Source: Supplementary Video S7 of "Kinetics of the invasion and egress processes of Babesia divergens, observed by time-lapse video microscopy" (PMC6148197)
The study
The authors film live Babesia divergens (Bd Rouen 1986 strain), a parasite that multiplies inside red blood cells, in asynchronous cultures in human A+ erythrocytes, to follow how parasites enter and leave host cells.

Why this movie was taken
It is one of a series following erythrocytes that hold different parasite stages; here the stage is a tetrad (four attached sister cells). No drug or mutant is used. Red is PKH26, a lipid dye labelling the erythrocyte plasma membrane; green is MitoTracker Green, labelling parasite mitochondria; grey is bright field. Single merged panel, confocal, 63x oil objective, 37 °C, cells in suspension. One frame per 1 s; the printed clock runs from 0 to 146 s. No scale bar; uninfected erythrocytes average about 8.2 µm across. More than one cell contains green signal at the start; the tetrad's cell is not marked, but is presumably the upper one with about four green spots.

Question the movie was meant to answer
How do the parasites of a tetrad and their host erythrocyte behave over time, in position, shape and contact with the membrane?

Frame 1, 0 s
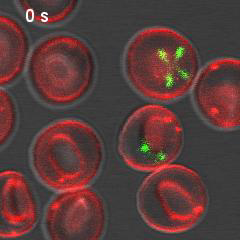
Babesia divergens lives and divides inside human erythrocytes, which have no nucleus, mitochondria or protein synthesis and so offer little more than haemoglobin-filled cytoplasm inside a flexible, spectrin-supported membrane. From other work, the parasite soon sheds its vacuole and lies directly in that cytoplasm; it divides by budding into attached pairs or, less often, a tetrad (the "Maltese cross"), and daughters eventually leave to invade new cells. The experiment asks whether a tetrad moves, changes shape or engages the host membrane, and whether the host deforms in response.

At the start, the presumed tetrad host holds four separate MitoTracker signals in a cross, consistent with each sister having its own mitochondrion while still joined at the centre. MitoTracker does not outline the parasite bodies, so their attachment and any membrane contact remain inferred. The tetrad sits to one side of its host, yet the PKH26-labelled membrane is round and continuous, with no sign of rupture or exit. The erythrocyte below contains two signals, probably paired sisters, beside an infolded membrane. Similar inner rings in cells without MitoTracker signal are probably the normal biconcave dimple cut by the optical section, so they need not reflect infection.

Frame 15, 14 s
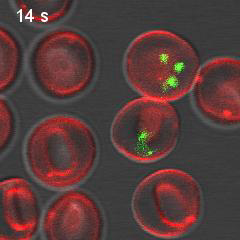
The tetrad's sister cells shift relative to one another or turn as a unit, while their host stays intact. Their mitochondria hold the cross for about 7 s, then rearrange within a few seconds into an arc, with one lying close to the host membrane near 12 s. By 14 s three MitoTracker signals are compact and the fourth is faint, more likely tilted out of the optical section than lost. Parasite motility could drive this, but so could the host rolling in suspension: neighbouring erythrocytes drift and turn too. One plane cannot separate these, nor show whether the sisters have detached.

The host membrane remains round and continuous, without a local bulge or tear, so nothing yet indicates egress. The erythrocyte with the presumed pair drifts off its lower neighbour and comes to rest against the tetrad's host, probably passively. Its two mitochondria also realign as its membrane fold loses its bright edges, suggesting that this whole cell tilted.

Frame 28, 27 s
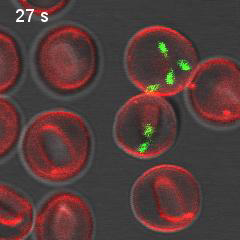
The tetrad's sister cells spread apart, and one of them reaches the membrane of their still intact host. Three mitochondria open from a tight cluster into a wider triangle, mostly by 20 s, and lengthen. Several taper toward a shared point, as expected if the sisters are pear-shaped and still joined there, though the unlabelled bodies could also have separated. One mitochondrion comes close to the host membrane by 18–20 s, beside the right-hand neighbour.

The fourth mitochondrion stays absent or barely detectable until 25 s, then appears at 26 s at the membrane facing the lower erythrocyte and overlaps PKH26 more strongly at 27 s. In B. divergens, egress usually begins when a parasite touches and deforms its host (PMC12872469), so this contact may be the first step of exit. The sister may have crawled there, but the PKH26 haze inside the host also falls by 27 s, so the section may simply cut deeper and bring a parked sister into view. The host stays round and unbroken. In the lower erythrocyte, two mitochondria become distinct, strengthening the case for a pair.

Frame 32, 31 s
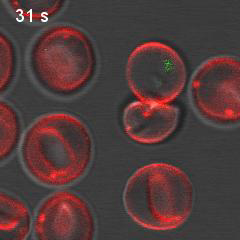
One sister of the tetrad leaves its host and pushes straight into the touching erythrocyte. Its mitochondrion lies at the host membrane at 27 s, exactly between the two cells at 28 s, and just inside the lower cell at 29 s, under an abruptly flattened, PKH26-rich membrane. The lower cell's own two mitochondria are both still in place at 29 s, so they did not supply this signal. Parasite actin-myosin motility could drive a crossing this fast.

The old host behaves as B. divergens hosts do when their membrane becomes leaky, rounding up and shrinking while staying intact (PMC12872469). Its section falls from about 8.9 to 7.4 µm by 31 s and its bright-field contrast fades from 28 s, which suggests haemoglobin loss, yet its outline shows no tear. The other sisters scatter. One mitochondrion touches the far membrane at 30 s, and at 30 and 31 s a pale, parasite-sized body accompanies a mitochondrion, so at least two sisters are probably still inside. No free parasites are visible.

The recipient responds strongly: by 30–31 s its membrane folds inward at the contact and its section shrinks from about 7.7 to 6.2 µm, while most other erythrocytes barely change. In this species a few seconds of strong folding normally precede entry (PMC12872469). Its own mitochondria have left the plane by 31 s.

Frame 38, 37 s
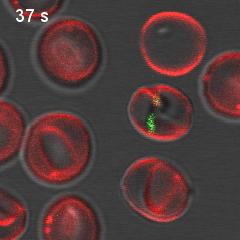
At least one sister stays inside the tetrad's host, while another parasite enters the lower erythrocyte. At 32 s a mitochondrion sits in the cleft beside the contact, apparently outside both cells, and by 34 s one lies under the recipient's flattened membrane, overlapping PKH26. This is probably a second sister following the one that crossed at 29 s, although the first could have backed out and entered again.

The sister left behind reaches its host's edge at 32–33 s. At 34 s a pale spot replaces its mitochondrion at that rim, and at 35–37 s a pale, parasite-sized body lies inside, first near that side and then by the far membrane, so it probably turned back rather than left. The host drifts free with a closed outline and almost no bright-field contrast: a leaky ghost whose pore has resealed or is too small to see.

The recipient re-expands but keeps an infold, with a mitochondrion at its tip at 37 s, as if membrane is still wrapping the invader. The mitochondrion opposite is largely free of PKH26 and probably belongs to the resident pair.

A dark, unlabelled body appears below the recipient at 35 s, reaches the top of the lowest erythrocyte at 36 s and its right rim at 37 s, where that cell deforms. Its speed suggests a free, swimming parasite, of unknown parentage.

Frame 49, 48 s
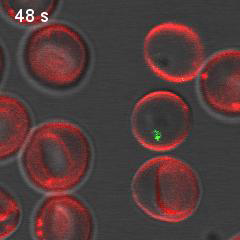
A sister remains inside the tetrad's ghost and keeps moving. A mitochondrion appears at its left edge at 39 s, by the opposite membrane at 41 s and at the upper left at 44 s; by 48 s only a dark, parasite-sized body is visible. One sister may be darting around a haemoglobin-depleted ghost, with little content to slow it, or several may be passing through the optical section. The membrane still shows no tear.

The recipient now holds newcomers beside its residents. At 40 s two of its mitochondria are free of PKH26, as the pair's were before, while one bright signal and one faint one overlap PKH26. That suggests one invader, perhaps two, wrapped in host membrane, probably a nascent vacuole. The cell stretches into an oval by 41–42 s, folds briefly again at 43–44 s, then rounds up by 48 s. As it rounds, the PKH26-wrapped signal fades at 45 s and the cell's bright-field contrast falls by almost half from 44 s, so haemoglobin is probably starting to leak. Only one mitochondrion stays in plane by 46–48 s.

The lowest erythrocyte narrows as the dark, free parasite runs along its rim at 37–38 s. That parasite is already clear of the cell at 39 s, moving at 2–3 µm/s, and the cell recovers without MitoTracker signal. This is a reversible contact rather than an invasion.

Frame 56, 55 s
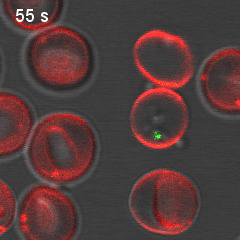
A parasite probably leaves the recipient, which has itself become a ghost. A pale, parasite-sized body lies just inside its lower right membrane at 52 s, meets the rim at 53–54 s and sits outside by 55 s, without a visible tear. The recipient's bright-field contrast has meanwhile faded almost to background, making haemoglobin loss likelier than tilt as the cause of its earlier rounding. In B. divergens, a leaky host is itself enough to start parasites moving (PMC12872469), but whether a resident or a recent invader left cannot be told. One mitochondrion inside stays put, and small pale bodies become visible around it. Another pale body lies outside, near the contact with the tetrad's ghost, from 50 s; its origin is unknown.

A sister is still moving inside the tetrad's ghost. The dark body near the lower left edge holds until 49 s. A mitochondrion then appears at the bottom membrane at 50 s and overlaps PKH26 at the lower right by 52 s; a pale body crosses the interior at 54 s and reaches the upper right membrane at 55 s. One sister circling by its own motility, at roughly 1–2 µm/s, fits best, though two could alternate in plane. Its membrane contacts open nothing visible.

A dark free parasite passes under the lowest erythrocyte at 51 s, touches its left rim at 52 s, crosses the medium at about 3 µm/s and reaches the cleft between two left-hand erythrocytes at 54 s. Neither has folded by 55 s.

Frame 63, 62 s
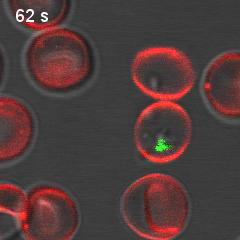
Two free parasites are now working on erythrocyte surfaces. The body that left the recipient carries MitoTracker signal at 58 s, so it is a parasite. It borders the PKH26-labelled rim by 59 s and slides along it, lying as a dark body beneath the cell at 61 s. No infolding accompanies this, so it is probably gliding over the outside rather than re-entering. At 62 s it is out of view, and the MitoTracker signal inside enlarges abruptly. Pale bodies inside and outside shift at the same moment, so the cell has probably rolled and brought residents into focus. A central pale body with faint MitoTracker signal from 56 to 59 s supports more than one parasite inside.

The dark parasite that reached the left-hand erythrocytes probably upends one. From 56 s the upper cell tilts, at 57 s it stands folded and edge-on with a dark body on its far side, and it then slides away. Its neighbours barely move, so parasite contact is likelier than passive tumbling; in the same study's Supplementary Video S1 a roaming merozoite tips and folds erythrocytes in the same way and moves on. No MitoTracker signal shows invasion here.

In the tetrad's ghost, a sister leaves the upper membrane after 57 s, crosses the interior by 60 s, then probably reaches the lower left as a pale body at 62 s. At about 1 µm/s, this looks like continued motility without exit; the membrane stays closed.

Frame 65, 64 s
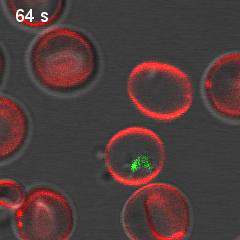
One sister still moves inside the tetrad's ghost, reversing direction rather than leaving. Its pale body rises from the lower left at 62 s, past mid-height at 63 s, to the upper membrane by 64 s, nearly 2 µm/s relative to the host. The ghost drifts down and tilts slightly, which accounts for part of this but seems too little for all of it. The membrane stays closed on contact.

The recipient separates from the ghost and comes to rest against the lowest erythrocyte, probably passively, although it travels farther than most neighbours. Its MitoTracker signal travels with it, favouring parasites inside over a free one above or below. That signal spreads into two unequal, connected patches, as two overlapping parasites or one turning mitochondrion could produce.

The pale body that has sat outside the recipient's upper left since 50 s lies over the rim at 62 s, overlaps the left edge at 63 s and sits outside it at 64 s. Rolling of the cell with an attached body fits better than a new exit, and no tear is visible. A dark body emerges at the lower-left rim at 63–64 s, on the other side from where the gliding parasite disappeared, so that parasite has probably passed beneath the cell rather than entered.

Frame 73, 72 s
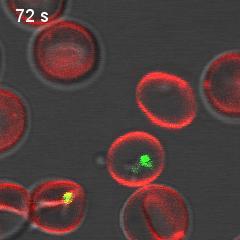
A free parasite probably starts to invade the lower-left erythrocyte, the clearest invasion sequence so far. The dark body leaves the recipient's edge after 64 s, crosses open medium at nearly 2 µm/s and meets that erythrocyte's near rim at 67 s. The cell buckles at 68 s; by 69 s a MitoTracker signal overlapping PKH26 sits where its membrane folds converge, and at 72 s it marks the end of one long fold. The parasite has probably drawn in host membrane. Folding alone does not prove entry, because in the same study's Supplementary Video S1 a merozoite folds erythrocytes this deeply and moves on within seconds.

A second free parasite lies beside the left neighbour at 67 s and below it until 71 s, then a pale body appears at the junction between the two cells at 72 s. Because it is still outside while the first lies in the folds, it cannot be the parasite already drawn in, though it may contribute to folding in the left neighbour.

The pale body beside the recipient shows MitoTracker signal at 68 s, so it is probably a parasite, not a vesicle. Inside, two unequal patches persist, favouring two parasites.

In the tetrad's ghost, the pale sister now stays by the upper membrane, neither crossing nor exiting.

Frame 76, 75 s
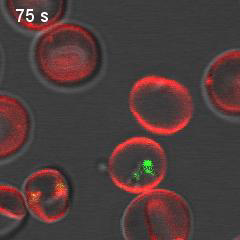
The lower-left erythrocyte probably takes in a second parasite, each of the two lying in host membrane. At 72–73 s one mitochondrion still marks the right end of the long fold, while a PKH26-rich spot appears at the opposite edge, where the cell touches its left neighbour. The second free parasite had probably just come round to that junction. By 74 s a mitochondrial signal lies at that edge; at 75 s signals sit at both sides, each overlapping a PKH26 patch, and the fold linking them has broken up. Both candidate invaders therefore seem to have engaged the same cell from opposite sides within about 7 s. One parasite dividing is implausible within seconds, but a tilting cell could have brought an existing second parasite into plane.

The host narrows and dents through 74 s, then partly rounds. This resembles the first recipient's response, though tumbling probably contributes.

That recipient keeps two unequal mitochondrial signals, and its outside parasite stays beside it without entering. In the tetrad's ghost, the pale sister remains at the upper membrane, overlapping PKH26 by 75 s, without visible exit.

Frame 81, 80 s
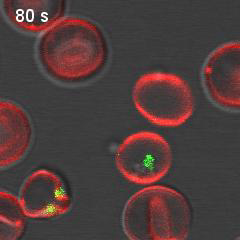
The lower-left erythrocyte recovers its shape while the two parasites it probably holds reposition along its membrane. One mitochondrion stays near the right rim; the other leaves the edge facing the left neighbour after 75 s and travels around the lower rim, bringing them from about 3.3 to 2.2 µm apart by 80 s. Rolling may contribute, but the narrowing gap favours some parasite movement. The host remains pinched until 77 s, then rounds by 80 s, repeating the first recipient's deformation and recovery. Both signals still overlap PKH26, consistent with host-derived membrane around the invaders.

In the first recipient, the lower mitochondrion fades at 78–79 s, but a pale body remains there, so that parasite was probably not lost. The outside parasite simultaneously shifts up the rim and touches it by 80 s, perhaps because the whole cell turned; entry is not evident.

The ghost's pale sister stays at the upper membrane. A faint dark shade appears outside at 80 s, but the outline remains closed, so exit is unproven.

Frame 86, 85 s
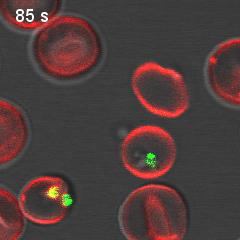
One parasite at the lower-left erythrocyte probably sits at its surface, while the other is inside and wrapped in host membrane. The mitochondrion at the lower rim moves inward, almost joins the right-hand one by 83 s, and by 85 s lies inside and still overlaps PKH26. The right-hand one slides down the rim and now straddles it, largely free of PKH26, where the membrane line is interrupted. My earlier reading that both were enclosed in host membrane now looks doubtful: this parasite may be leaving, entering, or only attached. Cell rolling could contribute to the exchange of positions, but the host has rounded up without new buckling.

The tetrad's ghost finally deforms where its sister parasite sits. The pale body protrudes slightly above the membrane at 82 s, then appears farther right as the rim flattens at 83 s and dents inward at 84–85 s. The parasite may be pulling on a slack membrane or exiting, though tilt is possible and no opening is visible.

The first recipient keeps its mitochondrial signal, and its outside parasite has not entered.

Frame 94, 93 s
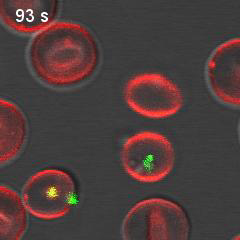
The lower-left erythrocyte buckles a second time while a parasite sits at its surface, which fits an invasion attempt that has not visibly finished. As that parasite's mitochondrion slides down the rim, the host flattens at 86 s and is pinched to a point by 88 s, with a PKH26-rich fold spreading inside. The cell then rounds up by 93 s. The mitochondrion dims and overlaps PKH26 at 92 s but straddles an interrupted rim again at 93 s, so entry is unproven. This renewed buckling makes attachment or entry likelier than the exit I considered at 85 s, although rolling could add to it.

The other parasite now lies near the host's centre and still overlaps PKH26 away from the rim, supporting a host-derived membrane around it.

In the tetrad's ghost, the dent relaxes by 88–89 s, and a pale body remains at the thickened upper membrane, just inside it at 92 s. This weakens the case for exit; the flatter oval probably reflects tilt. The first recipient keeps its mitochondrial signal, while its outside parasite fades from focus after 89 s.

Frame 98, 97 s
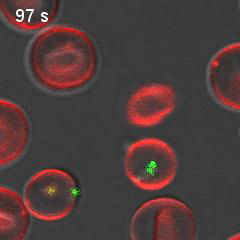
The lower-left erythrocyte stays round while its surface parasite remains attached, so the attempt I inferred at 93 s has neither visibly finished nor triggered new buckling. That parasite's mitochondrion creeps back up the rim by about 1 µm from 94 to 97 s and still straddles the membrane, free of PKH26. Gliding would fit, but slow host rolling is also possible, because the PKH26 spot at the opposite edge shifts slightly the other way. The enclosed parasite holds its place as its signal dims steadily. It is probably sinking out of the optical section, since the other mitochondria fade much less.

The tetrad's ghost shrinks in section, tilts the other way and gains a broad, blurred rim, as expected if the plane now grazes its curved surface. Its sister can no longer be made out, so neither retention nor exit can be judged.

The first recipient keeps its two-lobed mitochondrial signal, with pale and dark bodies beside it. A pale body at its upper-left rim, clearest at 94–96 s, is probably the outside parasite back in focus; the membrane there does not indent.

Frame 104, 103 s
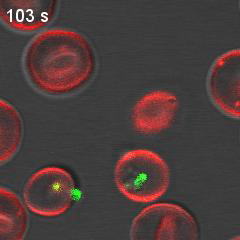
The tetrad's ghost deforms again at its upper right edge, where its remaining sister may be reappearing. From 102 s this edge becomes notched and pointed, and by 103 s a small dark body sits within the PKH26-labelled rim. A parasite pressing at the membrane would fit, but so would a fold or small opening. The body carries no MitoTracker signal and PKH26 haze fills the cell, so the plane still grazes its surface.

In the lower-left erythrocyte, the surface parasite stays attached without entering. Its mitochondrion slips about 0.6 µm back down the rim, lies slightly farther outside and provokes no buckling; a stalled invasion looks likelier. Both mitochondria dim at 100–101 s and recover together, so the whole cell moved through focus; the enclosed parasite was not sinking steadily alone. That parasite shifts slightly toward the attached one.

The first recipient drifts as its two-lobed signal and lower-left pale body turn together, indicating cell rolling. That body's faint MitoTracker signal suggests a third parasite inside.

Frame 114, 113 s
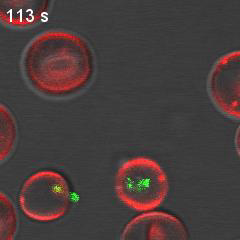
The first recipient probably does hold a third parasite, as its separate lower-left mitochondrion becomes distinct by 108-110 s. That signal moves up from the rim to the left of the two-lobed pair by 113 s while the pair levels out, so the group turns together. The outside pale body keeps its place at the upper-left rim, so simple in-plane rolling of the whole cell fits less well than I suggested at 103 s. Tilt or parasite movement could contribute.

In the lower-left erythrocyte, the surface parasite remains outside: its mitochondrion dims until 111 s, then recovers without host buckling, so entry still looks stalled. The enclosed parasite brightens while the attached one dims, probably because they lie at different depths, and ends about 0.7 µm closer to the rim beside it.

The tetrad's ghost fades abruptly by 105 s and disappears by 110 s. After its earlier grazing section, leaving the focal plane is likelier than disintegration, so its last sister's fate stays unknown.

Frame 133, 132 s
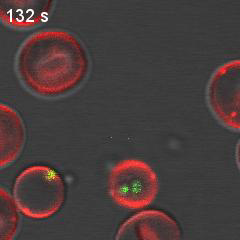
The lower-left erythrocyte rolls and carries its parasites with it. Its opposite PKH26 spot, the enclosed mitochondrion and the surface parasite all turn the same way, by roughly 25-50°. The enclosed parasite also moves outward to overlap the PKH26 rim by 119-122 s. It could be pressing on the membrane, but tilt may contribute and it does not exit.

The surface parasite loses its MitoTracker signal between 116 and 119 s, yet a pale body remains outside the same part of the rim. Its mitochondrion has probably left the focal plane; detachment or entry is unsupported, and the host stays unbuckled.

In the first recipient, the MitoTracker signals settle by 116 s into two patches that stay distinct, so the third parasite I favoured at 113 s is no longer well supported. The pair sinks slightly while the rim's PKH26 spot and outside pale body hold position, so slow parasite movement or tilt fits better than in-plane rolling.

The tetrad's ghost does not return. A small, unlabelled pale body drifts in the medium from 119 s; it could be a free parasite or a vesicle.

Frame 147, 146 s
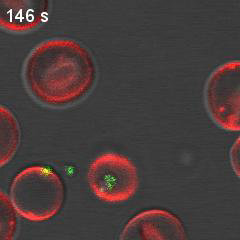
The surface parasite of the lower-left erythrocyte is still outside, so its invasion has failed so far. Its MitoTracker signal returns at 141 s and is strong by 144 s, confirming that the mitochondrion had only left focus. The parasite now lies clear of the rim by 1-2 µm. It swings down until 139 s, then about 3 µm back up, in the same direction as the host's rolling but farther. It could be loosely tethered, or detached and drifting or swimming.

The enclosed parasite reaches the membrane by 137 s, its mitochondrion partly beyond the PKH26 line, then turns with the rolling host. It may be pressing outward or starting to exit, but no opening appears and some overlap with PKH26 remains.

The first recipient drifts and tilts after 137 s: one parasite's mitochondrion dims to a pale body near the lower-left rim, while the outside body disappears from view. Both infected cells remain closed at the end, and the tetrad's ghost never returns.

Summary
*Babesia divergens* divides inside erythrocytes into attached sisters, which must detach, leave and invade new cells. The presumed tetrad held its cross for about 7 s, rearranged by 14 s and spread apart by 27 s inside an intact host. One sister was visible at the host membrane from 26 s, crossed it at 28–29 s and pushed straight into the touching erythrocyte; another probably followed at 32–34 s. From 28 s the old host rounded up, shrank and lost bright-field contrast without a visible tear, which suggests haemoglobin leakage. At least one sister stayed inside this ghost, crossing it repeatedly until about 64 s and then lying at its membrane, until the ghost left focus by 110 s. The recipient, already carrying a presumed pair, folded for about 15 s, rounded up by 48 s and then became a ghost too. A parasite probably left it at 52–55 s, glided round its surface and reached the lower-left erythrocyte at 67 s. Another free parasite deformed the lowest erythrocyte at 37–38 s without entering, and a dark free body, perhaps the same one, reached a cell that tipped over at 56–57 s. Two parasites engaged the lower-left erythrocyte at 68–75 s; one ended probably enclosed in host membrane, the other outside, clear of the rim by 146 s.

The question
The movie answers much of this. The sisters hold a cross (0–7 s), rearrange and separate (7–27 s), and one exits through the membrane it touches (26–29 s). Their host keeps its size and round outline until exit begins, then shrinks from about 8.9 to 7.5 µm in section and becomes an oval ghost, without a visible tear. Membrane contact alone does not guarantee exit: a sister touched the ghost's membrane many times, and its upper rim dented at 83–85 s without an opening. The number of sisters that left and the last one's fate remain unresolved. Parasite bodies are unlabelled, one optical plane misses depth, cells roll, and two infected cells confuse parentage.

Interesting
1. The first recipient lost its bright-field contrast about 15–25 s after the first crossing, and a parasite then seemed to leave it. Invasion may have made it leak and so set its resident pair in motion, because loss of host integrity is known to start *B. divergens* moving (PMC12872469). Invasion alone need not do this: in the same study's Supplementary Video S2 an invaded erythrocyte kept its contrast for about 100 s. The pair could also have been about to leave by chance. I am moderately confident about the leakage, less about its cause. Comparing a dye that enters only leaky cells in newly invaded erythrocytes with and without residents would test this.

2. PKH26 overlap may separate newcomers from residents. Invaders in both recipients overlapped it, the enclosed one for over a minute, while the resident pair and the outside parasite mostly did not. Invaders may keep a host-derived vacuole this long; an invader in Supplementary Video S2 also stayed beside PKH26 for about 100 s. I am moderately confident; three-dimensional imaging with a vacuole marker would test it.

3. Two parasites first lay in folds of the lower-left erythrocyte, yet one was outside from about 85 s, and renewed buckling at 86–93 s brought no visible entry. Prior invasion might hinder a second, but one failure is weak evidence: free merozoites here and in Supplementary Video S1 also fold erythrocytes and move on, and the first recipient took in at least one parasite besides its residents. Comparing entry rates into uninfected, newly invaded and artificially sphered erythrocytes would test this.

